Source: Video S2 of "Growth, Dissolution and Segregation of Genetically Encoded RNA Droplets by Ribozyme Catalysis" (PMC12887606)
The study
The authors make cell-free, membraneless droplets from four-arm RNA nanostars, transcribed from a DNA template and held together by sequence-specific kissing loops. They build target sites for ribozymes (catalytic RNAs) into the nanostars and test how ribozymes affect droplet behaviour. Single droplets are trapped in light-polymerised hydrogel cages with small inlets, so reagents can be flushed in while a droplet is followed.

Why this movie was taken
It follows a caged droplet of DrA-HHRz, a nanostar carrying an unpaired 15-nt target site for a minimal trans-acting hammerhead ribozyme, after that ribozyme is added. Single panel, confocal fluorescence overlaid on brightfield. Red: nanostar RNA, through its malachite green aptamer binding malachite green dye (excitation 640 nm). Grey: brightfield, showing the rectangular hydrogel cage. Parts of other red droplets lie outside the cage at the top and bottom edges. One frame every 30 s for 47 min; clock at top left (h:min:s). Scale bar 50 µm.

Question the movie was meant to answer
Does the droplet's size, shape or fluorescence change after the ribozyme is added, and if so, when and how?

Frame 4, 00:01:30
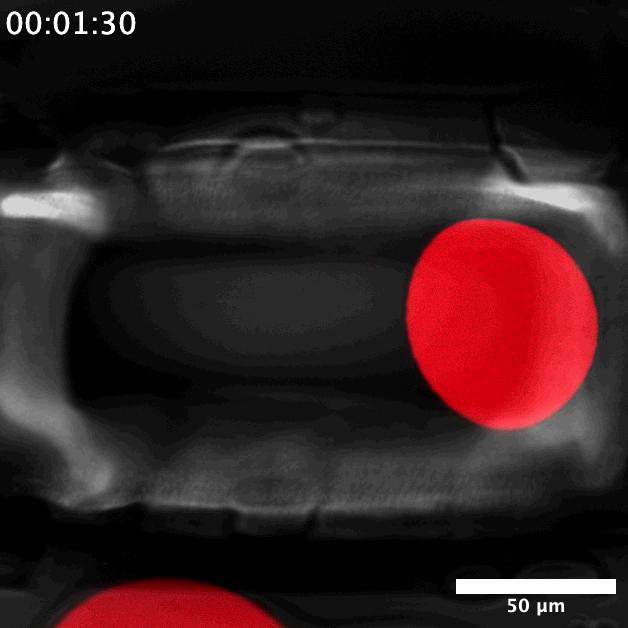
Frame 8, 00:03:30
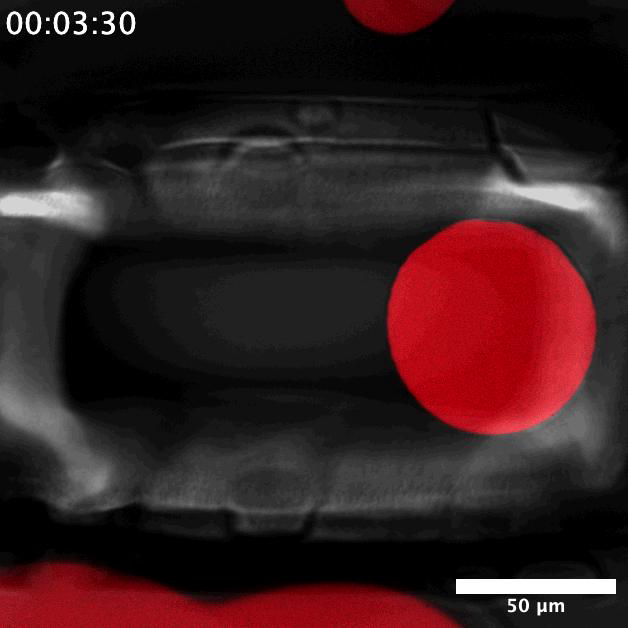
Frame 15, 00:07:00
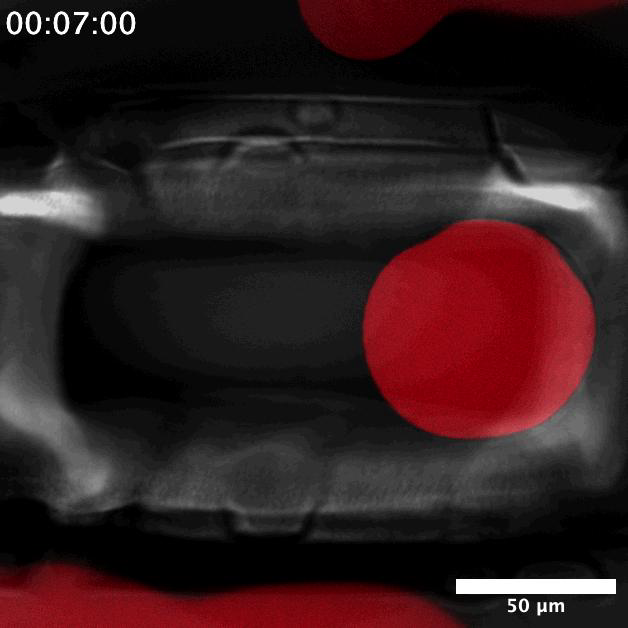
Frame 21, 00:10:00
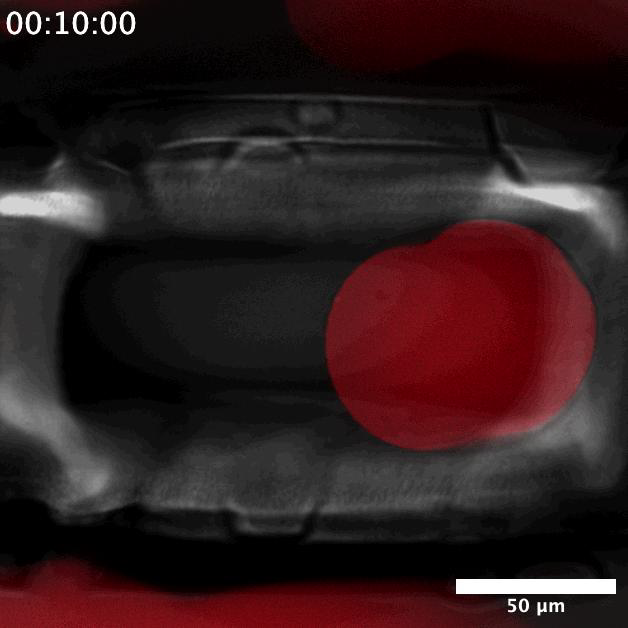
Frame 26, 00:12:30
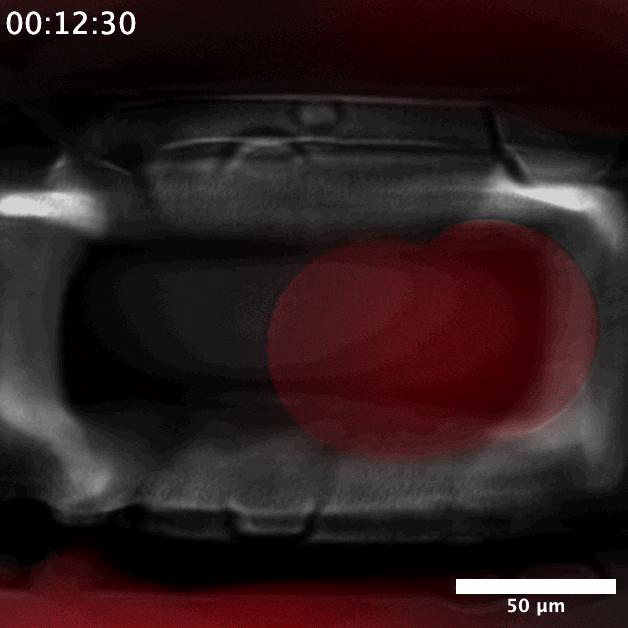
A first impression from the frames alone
Cohesive swelling accelerates, then the whole boundary is lost within about a minute. Seen: the droplet swells for about 11 min with a closed outline and no obvious RNA haze until about 12:30. Its free side advances at about 2, then 3 to 5, then 7 µm/min. The edge is present at 13:00 and has become a gradient by 13:30. Known: a droplet eroded only at its surface should shrink, and a network that loses valence can stop phase separating. Inference: many links are weakened through the bulk until the RNA-rich and dilute phases become nearly alike, so the interface fades instead of receding. A looser mesh that admits more ribozyme could add positive feedback. This differs from simple digestion from the outside.

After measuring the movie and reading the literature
Cut RNA droplet swells, then its edge vanishes
In one filmed droplet, adding a ribozyme that cuts the RNA building blocks made the droplet double in visible area and fade while keeping a sharp edge, until the free edge disappeared within about 30 seconds and the remaining RNA spread out.

What could not be tested comes first: there are no z-stacks, cleaved fractions, FRAP or dose series, so the mechanism is inferred from one measured droplet.

That droplet does what the first reader saw. Its area rises from 2881 to 6150 µm² by 13:00 and its free side accelerates from 2.4 to about 8 µm/min. Mean brightness falls 4.5-fold. If growth is isotropic, total signal falls only 30%, so dilution dominates; if height is fixed, it falls 52% and dilution explains about half of the dimming in fold terms.

The edge stays about 1 µm wide until 12:00, is 1.5 µm at 13:00, and cannot be found at 13:30. Its contrast was already weak: the step had fallen from 205 to 25 grey levels. Yet the two sides still differed about fourfold in the last sharp frame, and the trend extrapolates to zero about a minute later than the observed loss. Smooth fading and abrupt disconnection both remain possible.

Two points go against the reader's account. Haze starts by 11:00, not 12:30, and the zone near the free edge becomes 28% dimmer than the deep side. The change is graded from the exposed side, not even through the bulk. The proposed feedback is untested.

Dissolution needs catalysis: the buffer droplet shown and 3 of 3 inactive-ribozyme droplets stay intact in stills. Of four Fig. S3a replicates, all end as haze; two swell plainly and two slightly, by eye. Against generality, 0 of 4 in-situ replicates show strong swelling; they become shrinking blurred cores. Video 6, where only the linker is cut, swells x1.37 in area, then forms vacuoles and demixes with its boundary kept. Outside droplets in the main movie give no common threshold for edge loss.

The paper calls this dissolution within 15 min (n = 7); Fig. 2c shows the swelling but the text read does not discuss it. Swelling then narrow dissolution is known for salt-weakened coacervates, and nanostar dissolution across the phase boundary is known. One nanostar study argues that cutting the liquid alone should not swell a droplet, which counts against easy transfer. What is left as new is a ribozyme-driven, spatially graded example. The deciding test is z-stacks with cleaved fraction and FRAP at several ribozyme doses.

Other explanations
1. Surface erosion or a narrow front alone (about 5%): against, area doubles with a sharp edge. For, outside-in gradient and shrinking blurred cores in Fig. S3b.
2. Flattening, wall spreading or focal shift as the main cause (about 12%): for, no z-stack, the droplet touches the wall, and fixed-height growth leaves much dimming unexplained. Against, thinning alone should not cut confocal intensity smoothly 4.5-fold; wall sharpness is stable.
3. Osmotic swelling by trapped fragments without loss of binding (about 8% as sole cause): proposed for vacuoles in DNA droplets; does not by itself explain edge loss.
4. Bleaching, dye dilution or display scaling (about 2%): dye was in the added sample, controls stay bright, and none moves an edge by 50 µm. Contrast was adjusted by hand, so linearity is not assured.
5. New RNA synthesis (about 3%): signal proxies fall; residual polymerase in the overnight ribozyme mix is not excluded.

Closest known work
Nearest opened: PMC11733949. Salt-weakened coacervates show 'network swelling' (volume fraction up to x3) then a narrow dissolution regime near the critical point. Same: swelling then sharp loss as binding weakens. Left as new: the trigger is sequence-specific RNA cleavage, followed in time in one droplet with a gradient from the exposed side.
PMC10275875 (opened): restriction enzymes cut DNA nanostar droplets; droplets swell as vacuoles grow. Differs: vacuole-driven; it argues that cutting the liquid alone would not swell a droplet, which speaks against simple transfer of our reading.
PMC10907372 (opened): strand invasion lowers nanostar valence and dissolves condensates across the phase boundary; no swelling stage in passages read.
PMC13439265 (opened): enzyme degradation of DNA nanostar hydrogels; no swelling in passages found.
PMC11289419 (opened): RNA nanostar condensates; no dissolution result found.
Not read: the earlier DNA-droplet enzyme-degradation study cited as ref. 20 in PMC10275875 (not found); it could be closer.

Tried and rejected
First segmentation cut off the droplet top; redone in a check. Edge-width fits after 14:30 diverge, so no diffusion coefficient is claimed. Outside droplets tested as replicates: cropped and moving, and they gave no shared threshold. Video 6 intensity is partly saturated, so only area and appearance were used. Dropped from the first draft: the idea that fast and slow ribozymes give different dissolution modes, because the fast ribozyme also gives vacuoles (Video 6) and shrinking cores (S3b).

